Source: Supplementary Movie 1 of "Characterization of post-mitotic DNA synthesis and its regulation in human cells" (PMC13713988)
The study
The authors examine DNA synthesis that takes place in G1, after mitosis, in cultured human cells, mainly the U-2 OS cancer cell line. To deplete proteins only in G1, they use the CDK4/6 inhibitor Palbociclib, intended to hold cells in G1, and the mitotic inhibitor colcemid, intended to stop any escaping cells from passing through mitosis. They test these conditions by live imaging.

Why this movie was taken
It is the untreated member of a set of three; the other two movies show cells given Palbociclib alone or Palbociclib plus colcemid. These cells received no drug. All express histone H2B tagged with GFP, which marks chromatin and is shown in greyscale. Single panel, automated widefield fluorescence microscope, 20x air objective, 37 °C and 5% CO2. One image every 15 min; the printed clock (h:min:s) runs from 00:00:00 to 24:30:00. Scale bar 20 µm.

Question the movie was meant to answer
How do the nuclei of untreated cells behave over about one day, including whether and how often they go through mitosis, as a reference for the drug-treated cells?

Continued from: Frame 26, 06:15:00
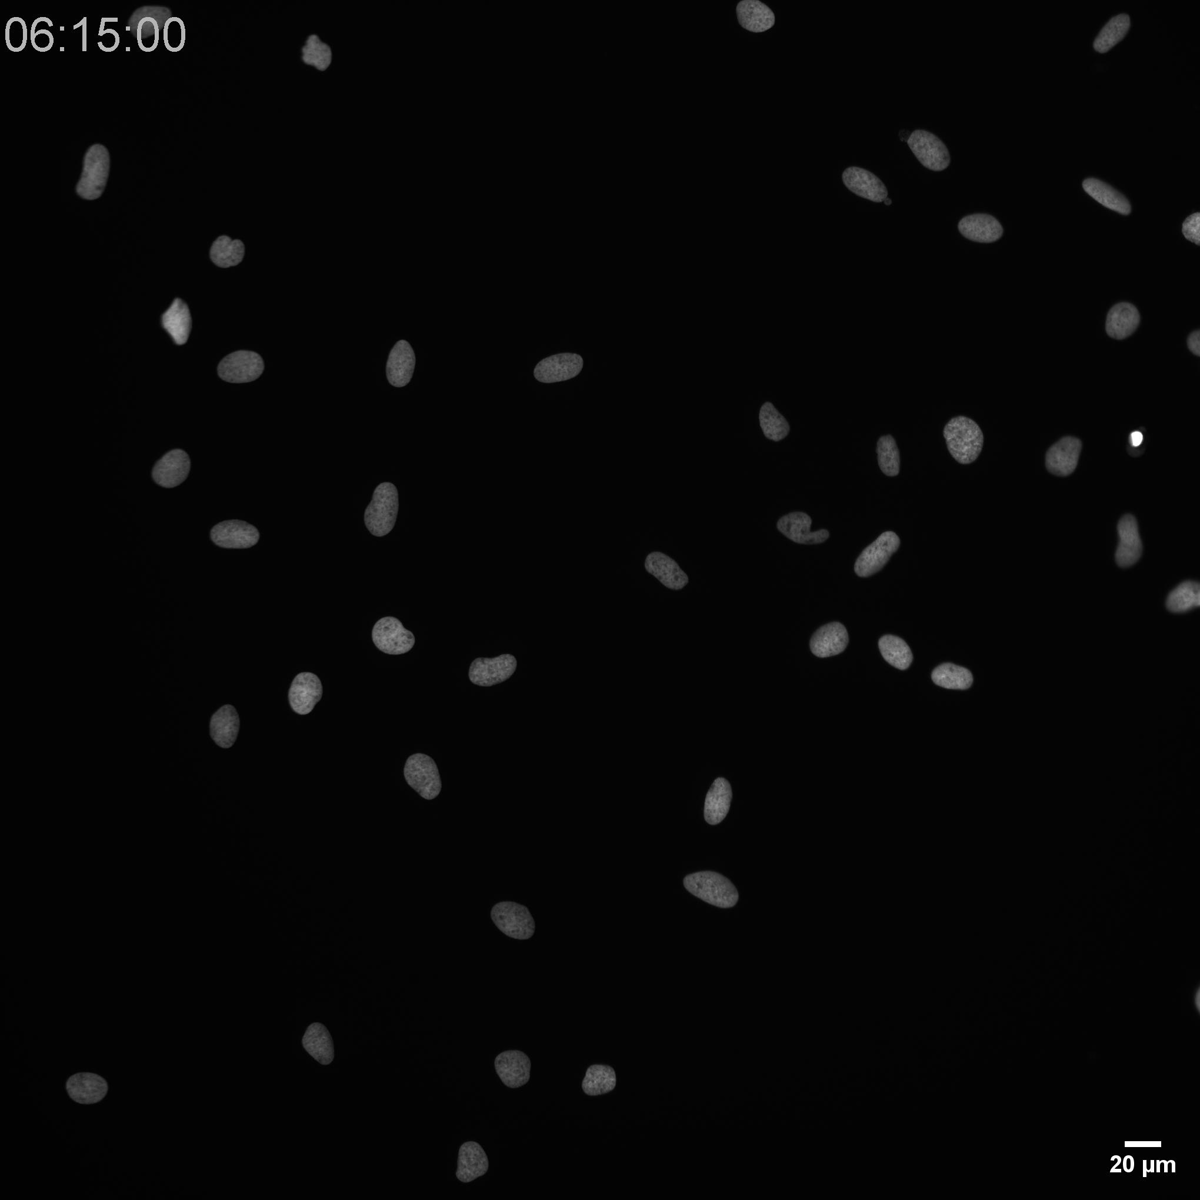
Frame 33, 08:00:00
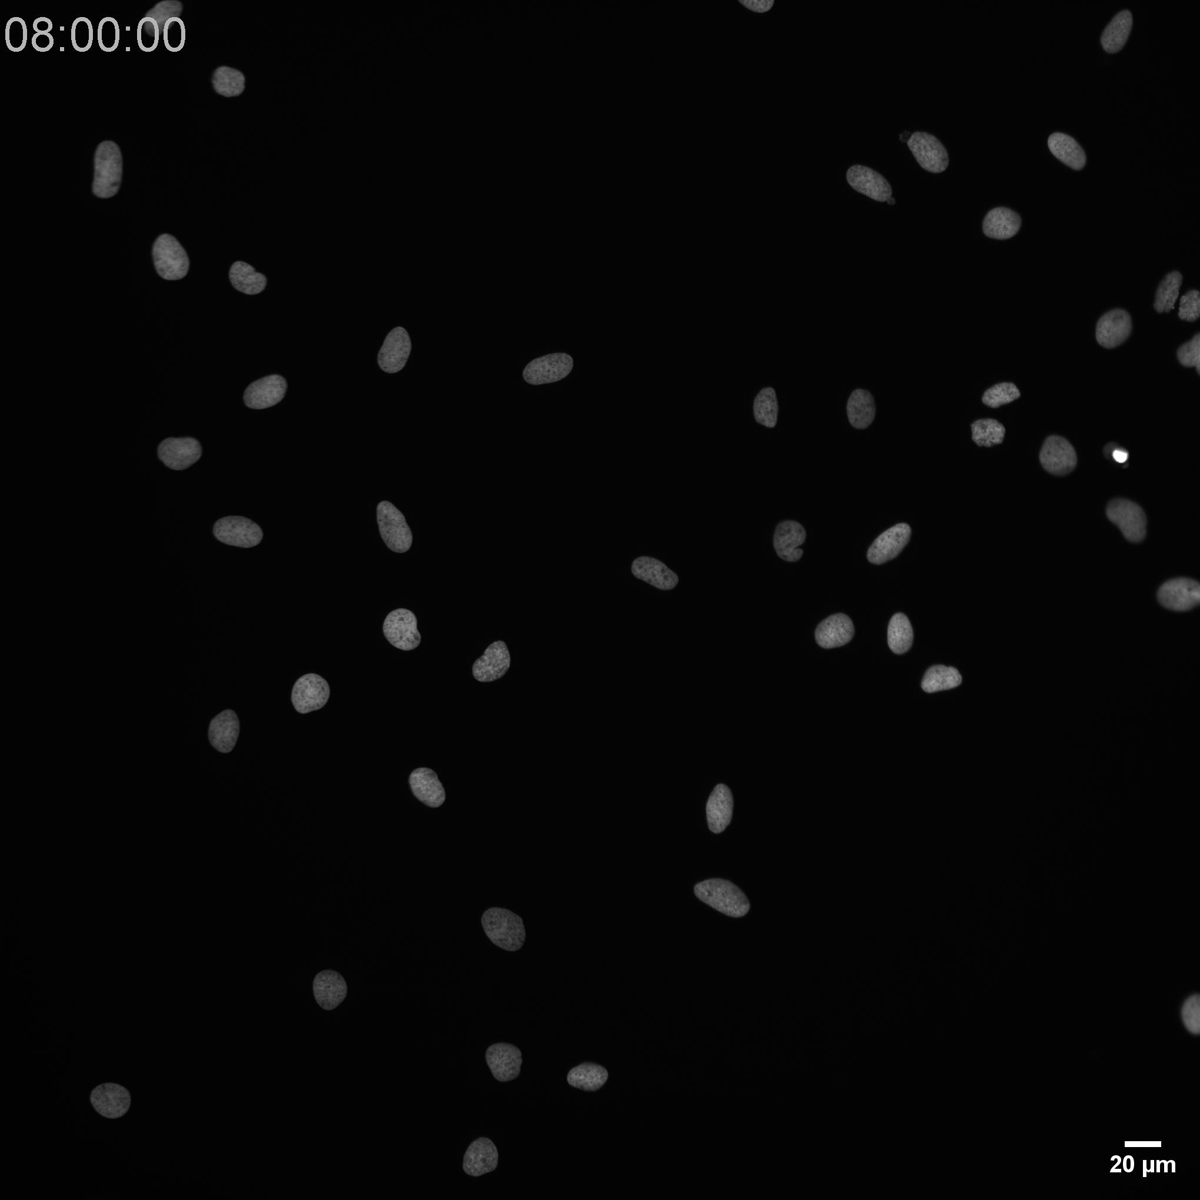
Two untreated cells divide almost together, raising the visible count to three in eight hours. The first, right of centre, has a large nucleus with coarse chromatin at 06:15, probably late G2 or early prophase. By 06:45 its H2B has gathered into bright, irregular chromosomes, so CDK1 has presumably driven condensation and envelope breakdown. A thin metaphase plate at 07:00 implies that spindle microtubules have aligned the chromosomes. Two sets have already parted by 07:15, only about 30 minutes after condensation was seen, and are dimming by 07:30; at 08:00 the crinkled daughters lie about 22 µm apart, entering G1. A cell at the right edge runs one step behind: its chromosomes condense at 06:45, are less neatly aligned at 07:00, and part by 07:30. Their near-synchrony could be chance or shared ancestry.

The angular upper-left nucleus broadens and dims into an oval, favouring mechanical deformation over prophase. The hooked nucleus shortens from about 30 to 24 µm into a rounder, notched body without releasing its lobe. The pyknotic body and both micronuclei persist.

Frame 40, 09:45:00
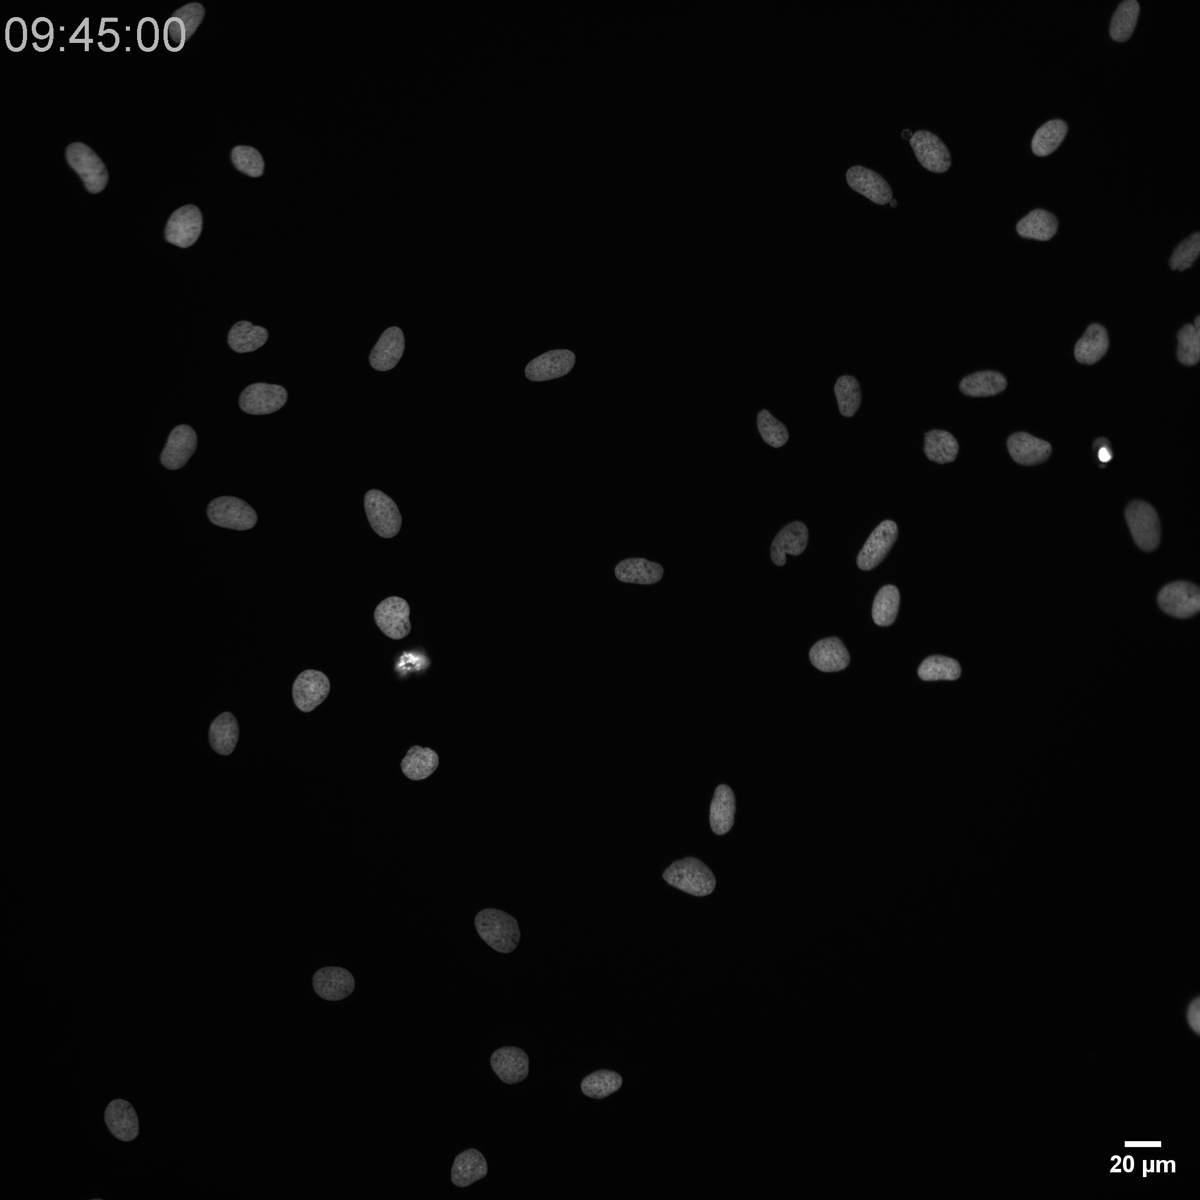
A fourth untreated cell enters mitosis, after a visible prophase. Left of centre, the indented nucleus present at 08:00 rounds up by 09:00 while its chromatin grows coarser, and by 09:30 it is distinctly clumped within a still smooth outline. Condensin and rising CDK1 activity are probably compacting chromosomes inside an intact envelope over half an hour or more. The next step is abrupt: by 09:45 the H2B forms a compact, very bright, irregular chromosome mass, consistent with prometaphase, so the envelope has presumably broken down within 15 minutes and the spindle has not yet aligned a plate. The chromatin also shifts roughly 35 µm in that step, probably because the cell retracts its attachments as it rounds up.

The daughters born right of centre separate from about 22 to 42 µm. One nucleus becomes a smooth oval while its sister stays crinkled, so envelope rounding in early G1 need not keep pace between sisters, perhaps because each cell spreads differently. Of the right-edge daughters, one stays visible; the other probably leaves view.

The central notched nucleus reopens its cleft and lengthens to about 28 µm with a curved lobe, so this deformation is recurrent. The pyknotic body and micronuclei persist.

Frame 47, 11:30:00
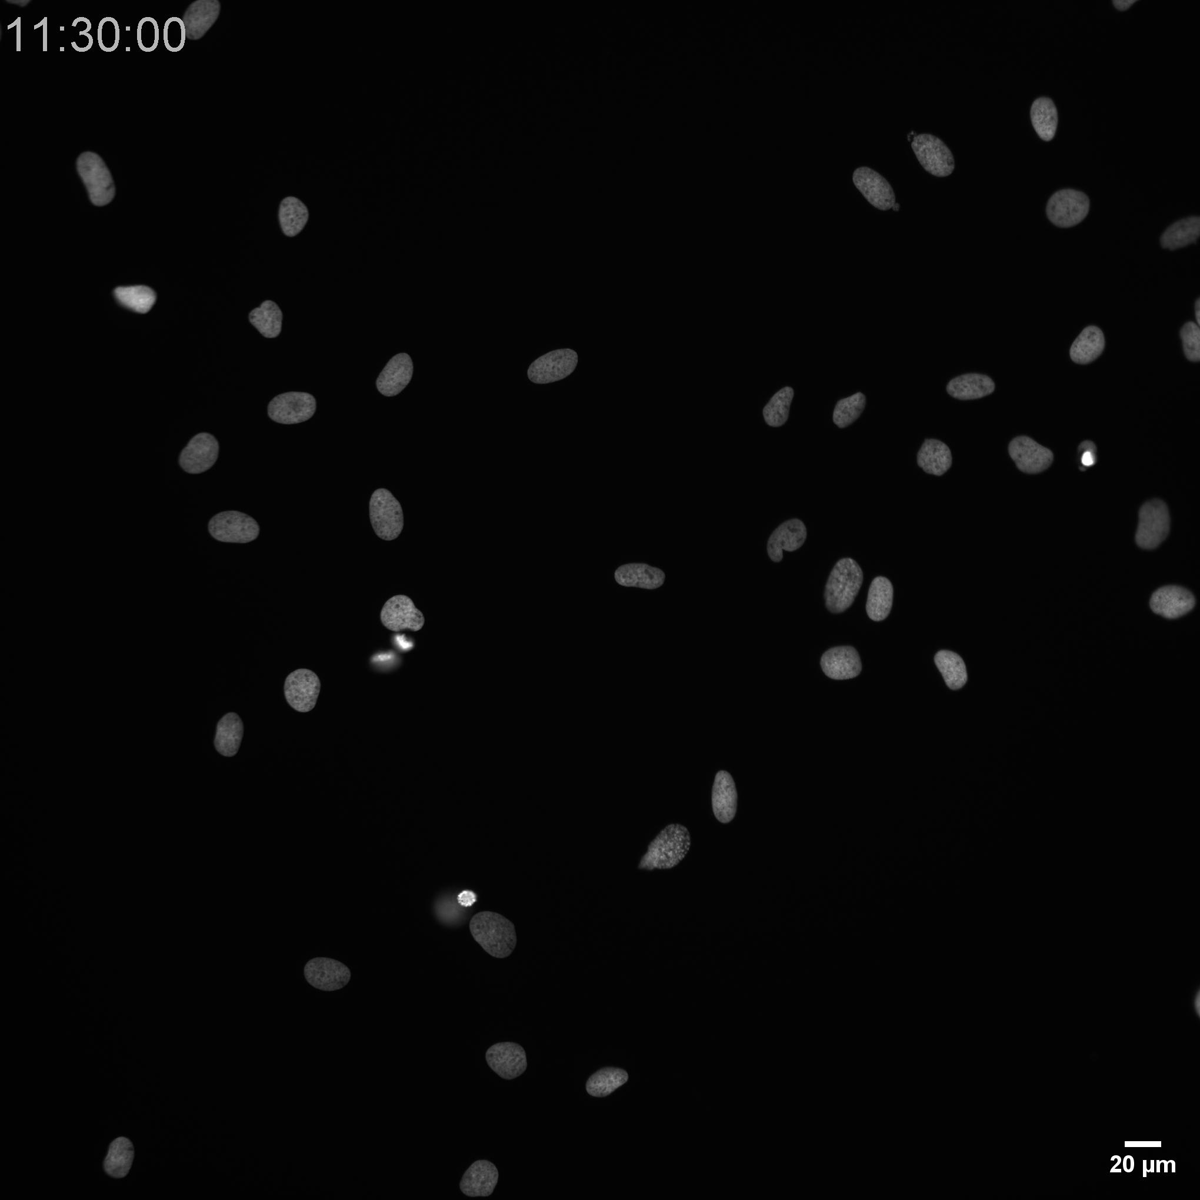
Two dividing cells linger in mitosis before completing it. The fourth keeps its chromosomes unsplit for at least 75 minutes; they flatten into a plate by 10:45 and part by 11:15, with the sets about 14 µm apart at 11:30. A fifth cell, below it, has an interphase-like nucleus at 10:00 but a bright, defocused chromatin mass about 40 µm away at 10:15, as expected when a rounding cell loosens its adhesions. By 11:00 its chromosomes form a ring with a darker centre, probably a plate viewed down the spindle axis. They stay unsplit through 11:15, at least 60 minutes; at 11:30 a smaller ring sits beside a dim, defocused patch, which suggests anaphase tilted out of focus.

The two divisions of about 07:15–07:30 took only 30–45 minutes from condensation to separation, so the spindle checkpoint probably held anaphase longer in these two cells, perhaps while late chromosomes attached. A spindle standing upright in a rounded cell could also take time to settle.

An upper-left nucleus becomes bright and pointed after moving roughly 48 µm, and a lower-central one turns granular and tapered. Either could be strain or early condensation.

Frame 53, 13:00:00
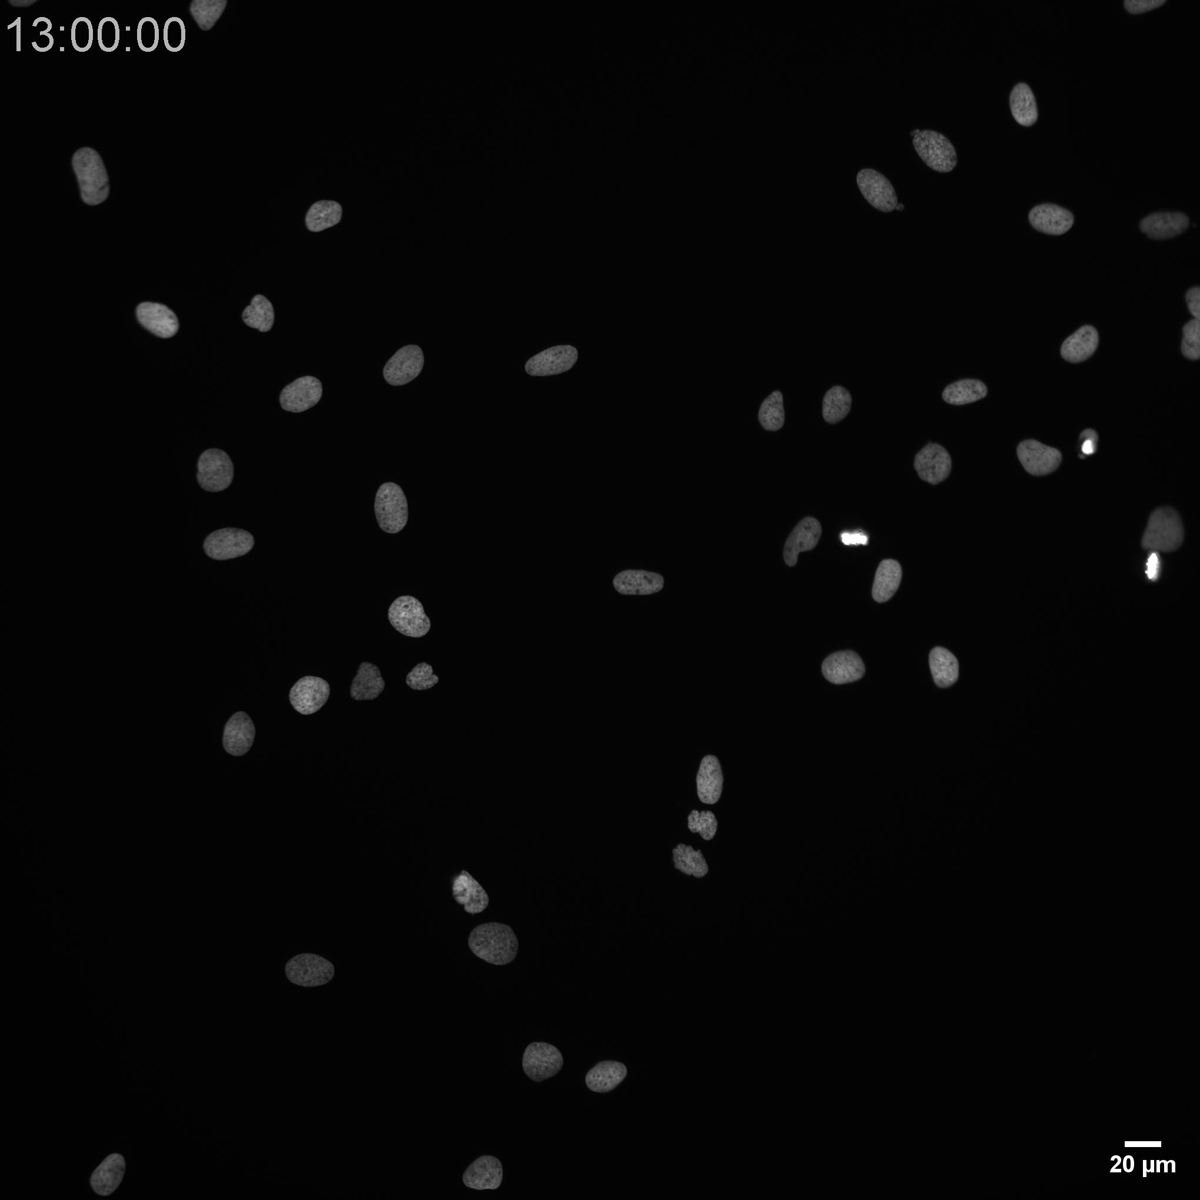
Mitosis is now clustering in the untreated population: a sixth cell divides and two more reach metaphase. The granular, tapered lower-central nucleus was in prophase. Its chromosomes are condensed and unaligned at 12:00, form a plate at 12:15 and part by 12:30; crinkled daughters lie about 21 µm apart at 13:00. The neighbouring nucleus bows around this cell, then regains its oval, probably because the rounded mitotic cell pushed on it.

Right of centre, a large nucleus, probably G2, becomes angular at 11:45 and coarsely ridged by 12:15, a slow prophase. Once its envelope has presumably broken down, it goes faster: loose chromosomes at 12:45, a plate at 13:00. A right-edge cell matches that timing.

The fifth cell leaves mitosis, but no separate sister emerges; its lobed, unevenly bright chromatin could be two overlapping daughters or a failed division. The fourth's daughters move about 29 µm apart. The bright upper-left nucleus relaxes to an oval, favouring strain.

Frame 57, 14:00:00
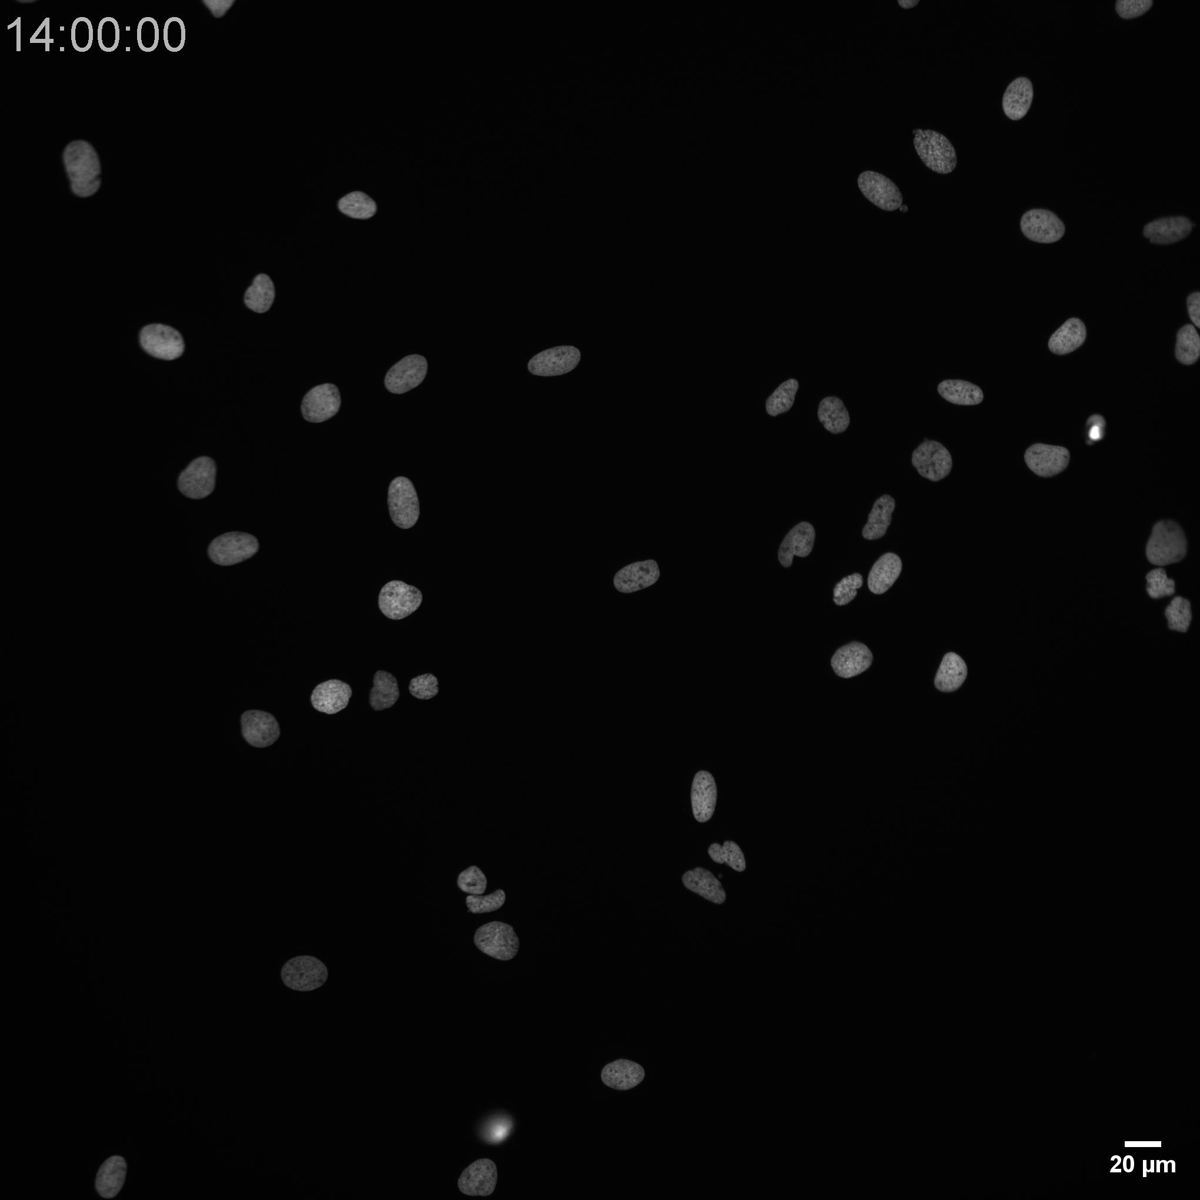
The two cells held at metaphase satisfy the spindle checkpoint and enter anaphase within the same 15-minute step, bringing completed untreated divisions to about eight. By 13:15 each plate has parted into two compact chromosome sets, about 16 µm apart right of centre; by 13:30 both pairs are already dim and decondensing. The right-of-centre sisters reach about 43 µm apart by 14:00, one settling beside an interphase neighbour, whereas the right-edge pair remains about 20 µm apart.

The fifth cell's ambiguous lobed chromatin resolves into two nuclei about 14 µm apart, so overlapping daughters now fit better than failed chromosome segregation. Without a membrane marker, failed cytokinesis leaving one binucleate cell is not excluded.

A lower cell, interphase-like at 13:30, probably enters mitosis: by 13:45 its chromatin is bright, defocused and about 45 µm away, as in the fifth cell's rounding. Death with detachment is the alternative.

